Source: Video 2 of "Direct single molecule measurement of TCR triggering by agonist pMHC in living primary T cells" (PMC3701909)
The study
The authors put living primary mouse CD4+ T cells on a supported lipid bilayer carrying the adhesion protein ICAM1 and peptide-MHC (pMHC), and image individual pMHC molecules and the cytosolic kinase ZAP70 at the contact, to study how antigen acts on the T cell receptor (TCR).

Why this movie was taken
It is one channel of a simultaneous two-colour recording of one AND TCR transgenic T cell, starting immediately after it lands on the bilayer. The cell expresses ZAP70-EGFP (grey, brighter where there is more ZAP70-EGFP near the bilayer). The bilayer carries agonist pMHC (moth cytochrome c peptide labelled with Atto647N), shown separately in Video 3 and not visible here. TIRF microscopy at 37°C, single panel, 1 frame per second, 500 ms exposure, 200 frames. No clock or scale bar; the paper gives a pixel of 105 nm, but it is unsure whether this file keeps that scale. The very bright objects at the edges are not identified in the paper.

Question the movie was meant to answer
Where and when does ZAP70-EGFP appear at the T cell's contact with the bilayer, and does its distribution change over time?

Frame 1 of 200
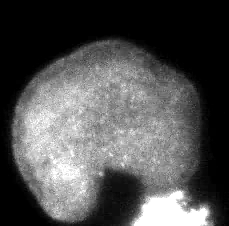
A CD4+ T cell has already spread on the bilayer and is poised to search it for antigen. ICAM1 holds the cell down through its integrin LFA-1, bringing AND TCRs within reach of the agonist pMHC. From other work, when a TCR binds agonist, the kinase Lck phosphorylates the ITAMs of the TCR's CD3 and zeta chains. ZAP70 then docks from the cytosol through its paired SH2 domains, is activated and phosphorylates LAT. ZAP70-EGFP gathering into spots at the contact would therefore report where receptors have been triggered, and the recording asks where and when that happens.

At this moment most ZAP70-EGFP looks cytosolic: its signal fills the footprint as a grainy haze, with only a few faint specks, mainly beside the deep notch, that one frame cannot separate from noise. The cell's smooth outer margin is dimmer, probably a thin, actin-driven lamella holding little cytosol. The brighter patches on one flank could be early recruitment, but thicker cytoplasm or membrane pressed closer to the bilayer would look the same in TIRF. In the dark notch, the cell either is absent or has not come close to the bilayer. Puncta that persist and move would support docking at receptors.

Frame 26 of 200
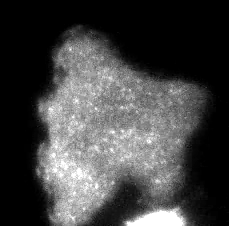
ZAP70-EGFP is now gathering into discrete spots across the contact, the pattern expected if the kinase docks on phosphorylated receptors. The few uncertain specks have become many small puncta, roughly doubling within 5 s and tripling by about 20 s. The bright flank patch has partly resolved into such spots, which strengthens the case for recruitment there, although a diffuse haze remains. Because 500 ms exposures blur freely diffusing kinase, the puncta probably mark slow, membrane-bound ZAP70. In the simultaneous pMHC recording of this cell (Video 3), about a quarter of bound agonist spots have bright ZAP70-EGFP on them, against about one in twenty places just beside them. Agonist is therefore associated with at least some of this recruitment, although most puncta have no detectable labelled pMHC beneath them. They remain scattered, with no central cluster yet.

Meanwhile the cell gives up its rounded spread, losing about an eighth of its contact area by 9 s. On the flank, the thin lamella separates from the body as a faint rim by about 3 s and is gone by 9 s, having retracted or lifted beyond TIRF range. The edge between the two remaining lobes becomes concave, probably as actomyosin tension pulls between adhesions. Small ruffles later reappear along the flank, so the cell is still probing the bilayer.

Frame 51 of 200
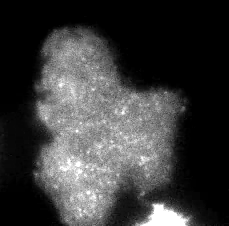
The T cell is holding ZAP70-EGFP at individual sites long enough for them to be carried inward, which strengthens the case that these puncta are kinase docked on membrane receptors. One punctum in the far lobe can be followed through the whole interval, drifting toward the middle of the contact by about a tenth of the cell's width and fading by 51 s; most other puncta that can be followed also move inward. Such slow, directed paths fit receptors coupled to retrograde actin flow, although movement of the lobe itself could contribute. A second punctum emerges inside the flank at about 33–35 s. In the simultaneous pMHC recording (Video 3), a single agonist spot had already been there from before 20 s. The two move together until the agonist signal vanishes in one step at 47 s, by unbinding or bleaching, while ZAP70-EGFP stays. This looks like kinase recruited to one engaged receptor and then outlasting its visible ligand. Other puncta remain scattered and brightest in the near flank lobe; no central cluster has formed.

The cell is also redistributing its contact. The side lobe's corner draws in while the far lobe widens along the flank, filling its dim pocket. A small flank flap pushes out until about 43 s, then withdraws, probably reflecting local actin protrusion against actomyosin pull.

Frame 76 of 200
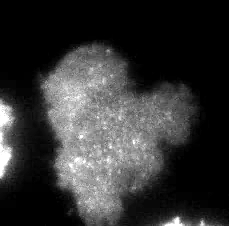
The T cell is keeping ZAP70-EGFP at some sites while it rebuilds the edge around them. The bright punctum inside the flank indentation can be followed throughout, moving inward by only about a twentieth of the cell's width and becoming slightly brighter rather than fading, although no agonist signal has returned beneath it in the pMHC recording (Video 3). The near lobe's flank edge withdraws two to three times farther, so this punctum is not simply riding with the margin. It probably marks several kinases on clustered receptors, perhaps held by further, unlabelled ligand or by ITAMs that stay phosphorylated. The neighbouring group stays in place while its spots rearrange. Puncta still lie across the middle without a central cluster.

The contact as a whole is beginning to shrink, by about a seventh, while it shifts toward the side lobe. That lobe's corner, drawn in earlier, pushes out as a finger by 59 s and swells into a rounded lobe by 63–72 s, while the far tip retracts and a small flap fills part of the deep notch. The new lobe is dim with few puncta, probably thin, freshly applied membrane with few triggered receptors.

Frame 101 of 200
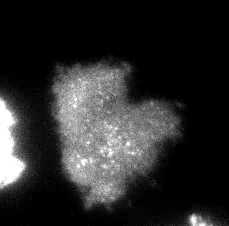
The T cell is now contracting strongly, and its ZAP70-EGFP puncta are gathering into a loose field near the middle. The contact loses almost a third of its area in this interval and ends at about half its starting size. In other work, AND T cells on ICAM1 and pMHC bilayers also spread and then contract, and this depends on myosin IIA (PMC3421155), so actomyosin is the likely motor. The tracked flank punctum moves farther inward, somewhat more than the edge beside it, while on the opposite side a bright punctum drifts the other way, toward it; all the puncta that can be followed move inward. Such convergence argues against simple drift of the whole cell and fits receptors carried centripetally by actin flow, although contraction of the cell body could also crowd them. The flank group persists but moves inward about as far as its margin. The tracked punctum dims slightly, which could be kinase release or bleaching.

The large rounded lobe flattens, mostly by 89 s, while the side lobe and the narrow opposite end also draw in, so the side lobe's extension was transient. Frayed corners and a faint thread outside the margin from about 93 s are probably retraction fibres at lingering adhesions. There is still no compact central cluster.

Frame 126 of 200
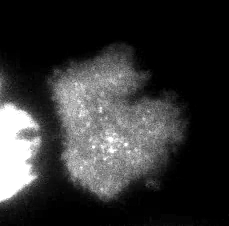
The T cell is concentrating its longest-held ZAP70-EGFP sites near the middle of the contact while the near flank loses part of its own. The tracked flank punctum creeps steadily inward, again by about a twentieth of the cell's width and somewhat farther than the edge beside it, and its partner opposite edges toward it. Between them the loose field tightens into a small bright knot, probably from merging or crowding receptor clusters, though it is still granular and not a mature central cluster. The brightest member of the flank group fades between about 117 and 126 s, while another remains. Because the central spots brighten and the tracked one no longer clearly dims, uniform bleaching is an unlikely cause; local kinase release or membrane lifting would fit.

The contraction has stopped without being reversed: the contact keeps about half its original area while its outline is reshaped. The flattened lobe beside the notch, the cleft between it and the side lobe, pushes out again, dim and nearly free of puncta, with a finger narrowing the notch, and the side lobe widens, probably through renewed actin-driven protrusion. The narrow end meanwhile draws in to a smoother taper.

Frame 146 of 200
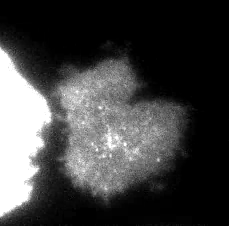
The T cell keeps building its central ZAP70-EGFP knot in place while the margin around it is reshaped, so the knot is not simply being swept along by the edge. The knot stays central and grows about a fifth brighter above its surroundings while tightening a little, its two main spots becoming a short chain. It is still granular and not a mature central cluster, and another group beside it stands out more. Docked kinase is probably being retained, replaced as molecules exchange, or still arriving. Near the side lobe's outer edge, a faint punctum emerges by about 131 s, then roughly doubles in brightness by 145 s while hardly moving, suggesting new recruitment outside the centre.

The lobe beside the notch narrows to a tip by 136 s, then withdraws, leaving faint remnants that are probably retraction fibres or lingering adhesions. Its renewed protrusion was brief, and its finger withdraws too, while the side lobe fills out, so the contact area as a whole stays level. The corner facing the very bright object also retreats, outpacing a punctum that creeps inward behind it. That object expands toward the cell, but contact is unclear and its glare makes haze there unreliable.

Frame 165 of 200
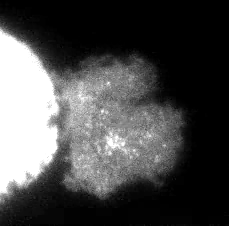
The T cell finishes packing its ZAP70-EGFP knot into a compact central cluster, continuing the gathering that began as the contact contracted. The short chain of spots becomes a bright, roughly ring-like knot by 149–152 s and then a dense clump, still granular, with fewer outlying spots; its brightness levels off from about 152 s. A punctum on the notch side persists and edges slightly toward it, while the long-held flank punctum dims until it can no longer be followed reliably. Docked kinase is probably being carried in on receptor microclusters by actin flow, though membrane pressed closer to the bilayer could add brightness. In other work, ZAP70 disappears from microclusters on the way in and does not accumulate in the mature central cluster, which takes about 10 min to form (PMC4923147), so this kinase-rich clump probably represents an earlier stage. The side-lobe punctum loses about half its brightness by 149–152 s but remains faintly visible, so the kinase there has only partly gone, or the membrane has lifted slightly.

The margin meanwhile protrudes again. From about 155 s the lobe beside the notch regrows as a dim sheet, overhanging the notch and rejoining the remnants left outside, which supports their being lingering attached membrane. The very bright object, probably a strongly expressing neighbouring cell, advances until its ruffled edge nearly meets this cell's, but touching cannot be confirmed.

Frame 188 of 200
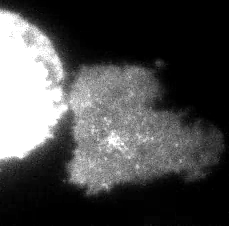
The T cell is extending a leading edge away from its bright neighbour while its ZAP70-EGFP cluster stays put, so the kinase-rich sites and the protrusion are now spatially separate. A small bulge at about 169 s becomes a rounded lobe by 177–180 s and then pushes outward by roughly a third of the cell's former width, probably through actin polymerisation. The new sheet grows from the side lobe and is dim with few puncta, as expected for thin membrane with few triggered receptors. The concave edge beside it fills in, while the outer margin of the lobe beside the notch draws back, leaving a small detached-looking spot off its corner by 184 s, probably a retraction remnant.

The cluster stays compact and keeps its brightness until about 184 s, dipping only slightly by 188 s, so the packing seen earlier has levelled off rather than come apart. A small group on its leading side holds its place instead of closing in, and other puncta move inward more weakly than before, so inward transport seems to have slowed. The neighbour's facing edge narrows to one near-touching point as its lower margin withdraws, so whether it steers the protrusion is unknown.

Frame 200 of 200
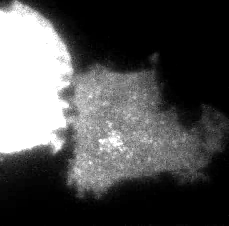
The T cell still holds a central ZAP70-EGFP cluster as its margin is remodelled, so its kinase-rich sites have outlasted several rounds of protrusion and retraction. The cluster broadens toward the neighbour as spots appear on that side from about 192 s, and it is bright again at 200 s, so the slight dip before was not lasting release. It remains granular, probably several receptor microclusters rather than one fused body. The small group on its leading side brightens, one spot peaking at about 198 s, then fades within the last 2 s without visibly merging.

The leading sheet loses close contact: dim patches open within it from about 190 s, leaving a faint outer flap, probably ruffling or lifting membrane. The outer margin of the lobe beside the notch becomes concave, and a thin tether joins its corner to the former detached spot, supporting a retraction fibre under tension. The neighbour now meets or nearly meets this cell through several finger-like projections, though its glare hides whether membranes touch.

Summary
A CD4+ T cell reads antigen by adhering through LFA-1 and ICAM1 while its TCRs sample pMHC. In other work, Lck phosphorylates engaged receptors, ZAP70 docks on them, and actin flow carries the resulting microclusters inward. Here the cell was already spread at 1 s, with mostly diffuse ZAP70-EGFP and a few uncertain specks. By 26 s many puncta were scattered across the contact, as expected if kinase had docked on receptors. From 26 to 101 s nearly all puncta that could be followed crept inward, and the contact shrank to about half its starting area, mostly after 45 s; in other work such contraction of AND T cells depends on myosin IIA (PMC3421155). A loose field at 101 s became a small knot by 126 s and, brightening and tightening steadily, a dense, granular cluster by about 152 s. The cluster then kept its brightness apart from a slight dip at 188–196 s, and was broader at 200 s. Sites differed in fate: part of a flank group faded at 117–126 s, and a side-lobe punctum appeared at about 131 s, peaked at 145 s and lost half its brightness by 152 s. Throughout, the margin protruded and retracted, and new sheets were dim with few puncta.

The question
The movie answers where and when ZAP70-EGFP gathers clearly. Diffuse at first (frame 1), it formed scattered puncta by 26 s that were still dispersed at 51 s, gathered into a knot by 101–126 s and a dense cluster by about 152 s, which remained at 200 s. Its distribution therefore changed from dispersed to clustered, with some sites lost on the way. What the puncta mean needs the simultaneous pMHC recording (Video 3). Up to about 50 s, roughly a quarter of bound agonist spots carry bright ZAP70-EGFP, against 4–8% of places just beside them, which supports recruitment to triggered receptors. Most puncta still have no visible agonist, and from about 75 s the overlap is weak, perhaps because the label bleaches, ligand unbinds, or kinase leaves receptors that stay engaged. Membrane height could also alter TIRF brightness.

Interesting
1. At one flank site a single agonist spot is visible from before 20 s, ZAP70-EGFP appears on it at 33–35 s, and the agonist vanishes in one step at 47 s while the kinase can be followed until about 150 s. Across 48 long-lived agonist spots from the first minute, however, ZAP70-EGFP falls close to the level of its surroundings within about 10 s of the agonist's loss, though errors in following the site would exaggerate this, so long retention is probably the exception. I am confident of the sequence at this site; bleaching of the label, or unlabelled ligand rebinding, could explain the retention. Test: vary laser power and peptide dwell time, and block Lck after recruitment.

2. The cluster holds nearly the same place on the bilayer from 126 to 200 s while the cell's contact shifts away, leaving it off-centre. Receptors may be anchored by bound ligand or an internal structure such as the centrosome. In other work ZAP70 does not accumulate in the mature central cluster, which forms over about 10 min (PMC4923147), so this is probably an earlier stage. I am confident of the position, unsure of the cause. Test: image centrosomes, depolymerise microtubules, and record for longer.

3. The cell protrudes away from its neighbour from about 169 s as that object nearly meets it. This could be contact-guided polarisation or coincidence; with one cell, confidence is low. Test: compare many isolated and approached cells, with membrane and actin labels.

